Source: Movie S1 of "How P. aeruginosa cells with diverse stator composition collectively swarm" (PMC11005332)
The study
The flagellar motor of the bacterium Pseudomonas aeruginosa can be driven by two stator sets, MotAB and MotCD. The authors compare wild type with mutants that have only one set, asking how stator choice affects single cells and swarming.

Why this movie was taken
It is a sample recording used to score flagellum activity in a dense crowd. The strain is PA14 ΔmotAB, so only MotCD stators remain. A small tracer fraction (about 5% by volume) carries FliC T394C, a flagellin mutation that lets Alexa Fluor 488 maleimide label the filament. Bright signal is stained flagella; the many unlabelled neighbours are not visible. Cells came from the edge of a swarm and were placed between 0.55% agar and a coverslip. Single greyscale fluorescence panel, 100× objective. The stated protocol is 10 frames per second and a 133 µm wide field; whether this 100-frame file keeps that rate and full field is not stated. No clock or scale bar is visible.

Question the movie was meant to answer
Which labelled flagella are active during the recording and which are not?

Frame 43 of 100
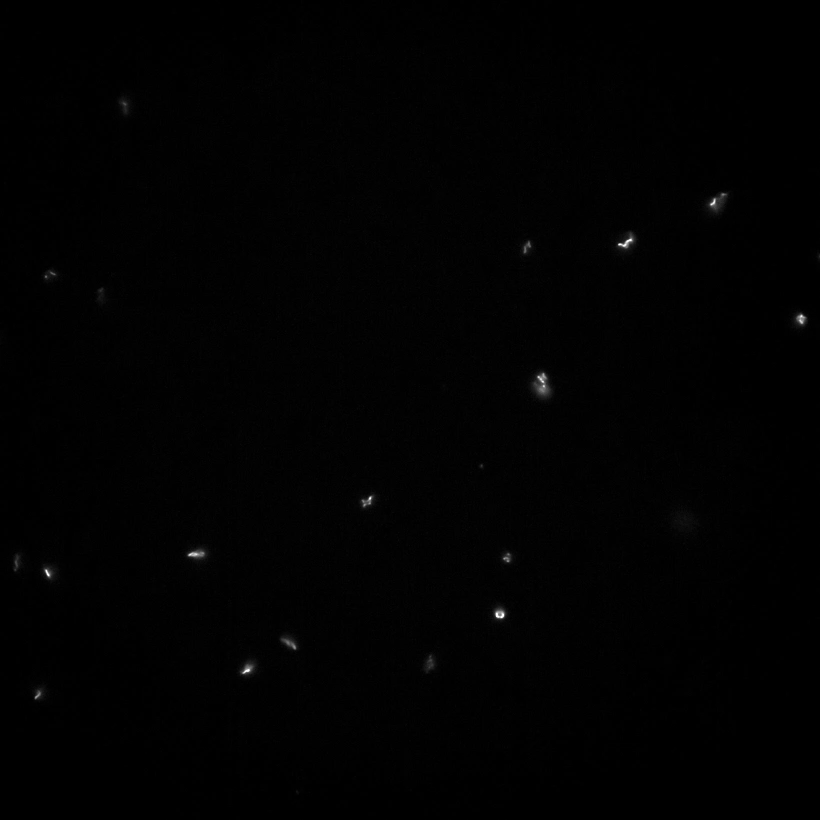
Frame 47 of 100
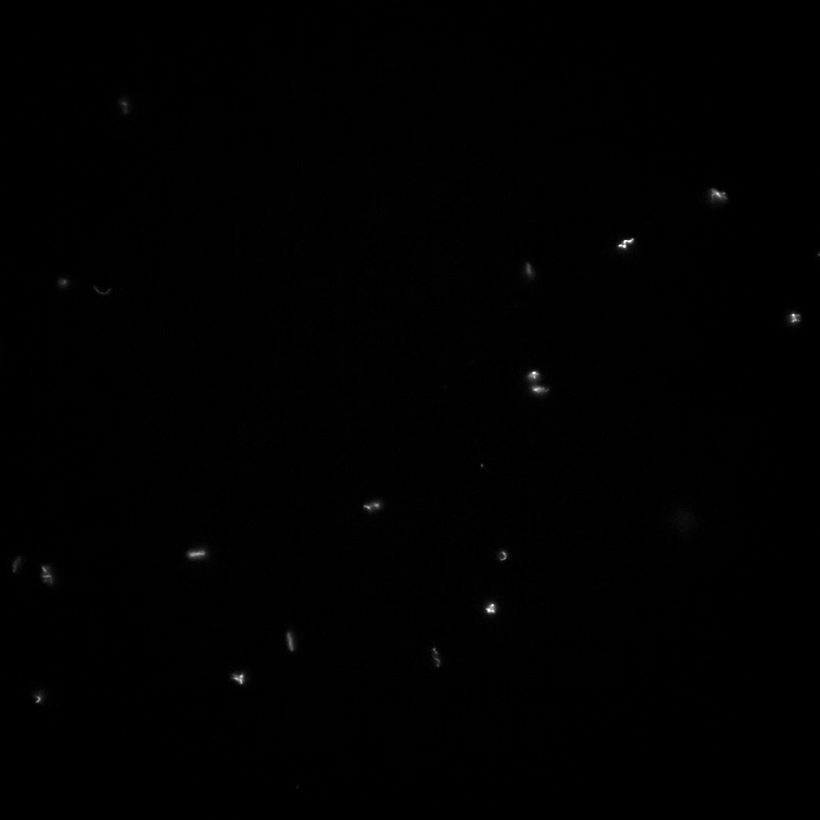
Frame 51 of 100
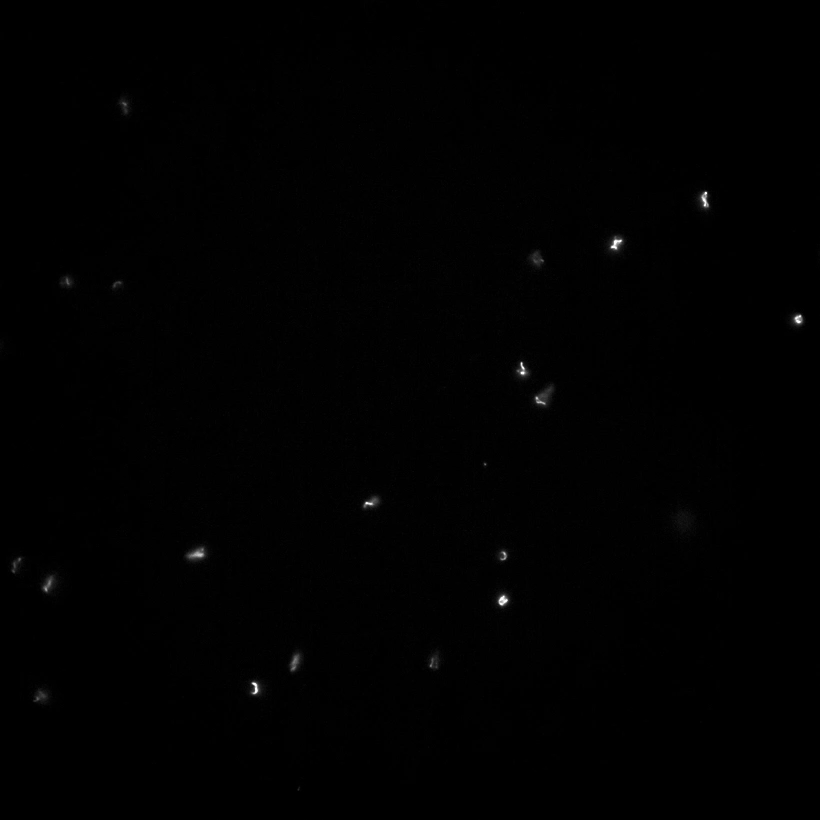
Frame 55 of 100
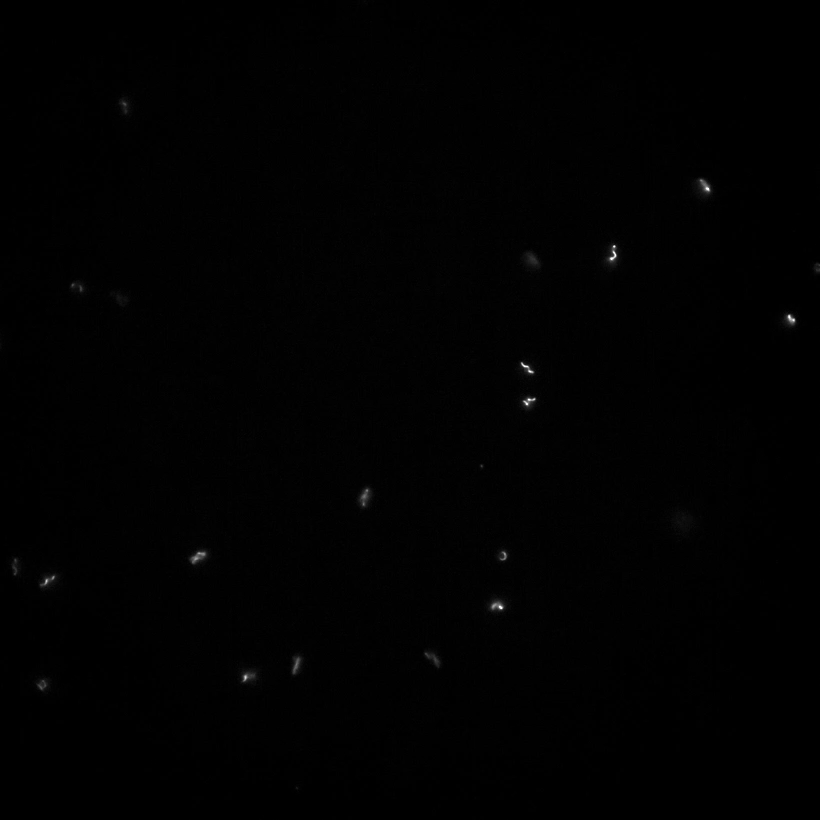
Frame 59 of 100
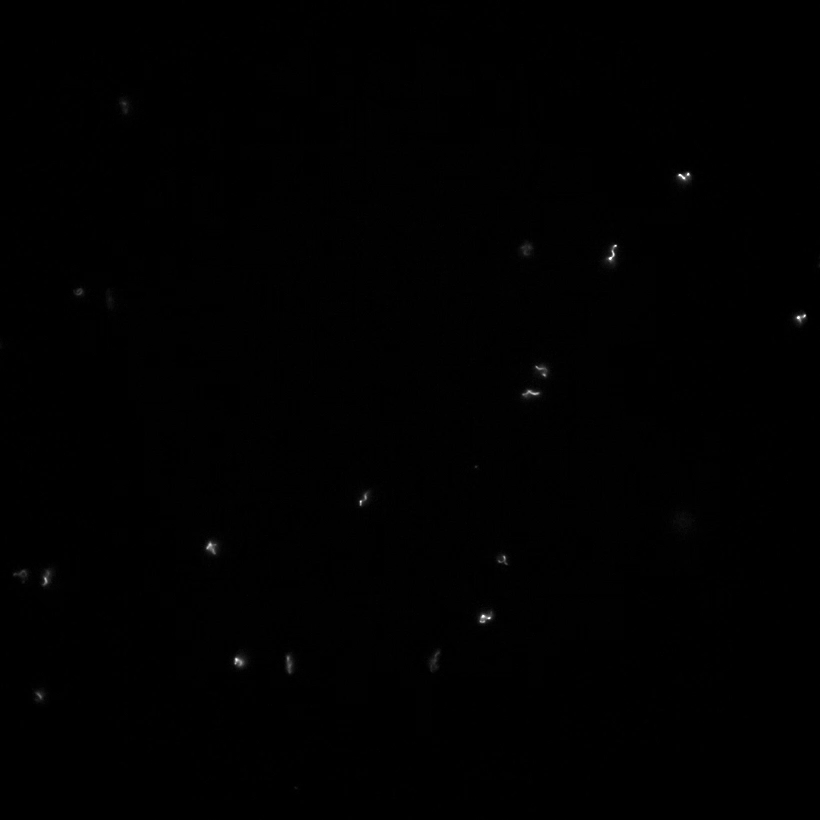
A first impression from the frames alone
A flagellum in a MotCD-only cell holds its shape for about 0.7–1.0 s, then resumes, while neighbours keep reshaping. Seen in frames: the filament keeps nearly one zigzag over frames 41–48, reshapes, then keeps nearly one hooked form over 54–64. Its upper-right neighbour and the central pair keep changing, so neither a field-wide stop nor a focus change explains it. Durations assume the stated 10 frames per second. Inference: the motor repeatedly slows or is blocked and then recovers, so activity would be a time-varying state and not a fixed property of a cell. Contact trapping, reversal pauses and brief stator loss could each do this, and the movie cannot separate them. Matching rotation phase at each exposure is possible but unlikely over 8–11 frames.

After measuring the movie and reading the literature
A swarming bacterium's flagellum briefly holds still, then moves
In a crowded swarm sample, one labelled flagellum keeps a nearly fixed shape for about four to six frames at a time and then moves again; similar holds appear in 4 of 10 active filament tracks in this movie, and the authors already assume brief motor halts in their model.

A single flagellum drives each P. aeruginosa cell. The authors scored labelled flagella in a dense swarm sample as active or inactive over a whole recording. The first reader noticed one filament that seemed to stop and restart within it.

What could not be tested comes first. Cell bodies and neighbours are invisible, there is no dilute or high-speed control, and the frame rate of the file is unverified. The cause, and even whether the motor stops, is therefore untested.

The event is present, but shorter and more broken than described. A zigzag persists through frames 41-46 and has changed by 47-48. A hook persists in 54-59, differs in 60, and a related form persists in 61-64 before a smeared frame and a new orientation at 66. Under the strict counting rule only 56-59 and 61-64 qualify. The target's run lengths do not exceed a shuffle of its own values, so a separately timed paused state is not shown for it.

No frames are repeated, and the central pair reshapes throughout, which excludes a frozen file or a field-wide stop. The upper-right neighbour, however, also holds at 59-62 and 65-70, and a distant filament is still through the second period. The neighbours are not the clean contrast claimed.

Rotation in step with the camera is unlikely. The stated exposure is 100 ms with an open shutter, so fast rotation should blur, as the same filament does in frames 2-4. The sharpness score alone does not settle it: a simulated thin helix rotating fully scores 0.184, inside the hold range of 0.15-0.20.

Strict holds occur in 4 of 10 active tracks here and 5 of 8 in the wild-type movie; 11 of 13 MotAB-only tracks are nearly still throughout. The behaviour is not particular to MotCD-only cells.

The best account is a brief stop under contact or crowding (about 40%), with slow irregular movement and an intrinsic motor pause as the main rivals.

That activity varies in time is not new. The paper discusses intermittency, and its supplement says motors temporarily halt or reverse and builds halts into the simulation. The nearest opened work shows filaments with the same label alternating between movement and entrapment in agar; pauses of swimming P. aeruginosa are established, and E. coli swarmers jam and recover. What is left is a small new setting: single filaments of a MotCD-only mutant in a swarm crowd, in one movie. Interest is low.

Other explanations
1. Slow, irregular movement with no separate paused state (about 20%). For: the target's run lengths match a shuffle of its own values, p 0.10-0.82. Against: the upper-right neighbour does show clustering (p 0.003-0.016, uncorrected).
2. Motor pause or reversal dwell (about 20%). For: run-reverse-pause is established in P. aeruginosa in liquid, pausing 4.3% of tracking time (PMC4817248). Against: the target's held-looking frames are about 20 of 100 by eye, but different media and measures make this weak.
3. Stator loss and rebinding (about 10%). Against: MotCD numbers rise with load (PMC11633141). Untested here.
4. Locked hook or filament flipping without rotation (about 5%). For: rotation stops before flipping in soft agar (PMC5703839). Against: in the Salmonella example the sequence plays out within about 0.1 s, shorter than these holds. Untested here.
5. Rotation at a multiple of the frame rate (about 5%). Against: a 100 ms open-shutter exposure should blur it, as in frames 2-4 and 28, whereas the holds show a clear zigzag. For: simulated thin helices (0.2 um) rotating fully score 0.184, inside the hold range, and the file's exposure is unverified.
6. Duplicated frames or a field-wide stop (under 1%): no identical frames; the central pair changes.

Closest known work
Nearest: PMC13188907 (opened, passages; its movie not seen): P. aeruginosa fliC T394C labelled filaments in soft agar alternate rapid movement with temporary entrapment. Same label and behaviour; agar pores and not a dense swarm crowd; the stator mutant was not named in the passages read.
PMC11005332 (source, opened): same strain and movie; motors described and modelled as halting.
PMC4817248 (opened): run-reverse-pause swimming in liquid, from cell tracks.
PMC7326100 (opened): fluorescent E. coli swarmers jammed about 20% of the time, about 0.5 s per reversal; peritrichous, filaments roll while the cell is jammed.
PMC5703839 (opened): filament rotation stops before flipping in soft agar; Salmonella and E. coli.
PMC11633141 (opened): load behaviour of MotCD; no filament holds in the passages read.
Left as new: only that such holds are seen on single filaments of a MotCD-only mutant in a swarm crowd (4 of 10 active tracks, one movie).

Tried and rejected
Similarity alone does not detect stopped filaments: a rotating filament seen as a blurred band also scores high (target 2-4; upper-right 11-18), so sharpness was added. That criterion is imperfect: blurred-band frames of the upper-right filament score 0.11-0.15, touching the 0.15 cut, and thin simulated rotating helices exceed it. A test whether jump frames blend the frames before and after, to prove consecutive sampling, was inconclusive. Track spread (median 2.0 um) did not settle the frame rate. Movie S2 is not used as a strain comparison because the paper slowed imaging of that strain to 1 fps. The automatic track of the target ended at frame 64, so later holds are not in the counts; a dedicated follower covered all 100 frames.

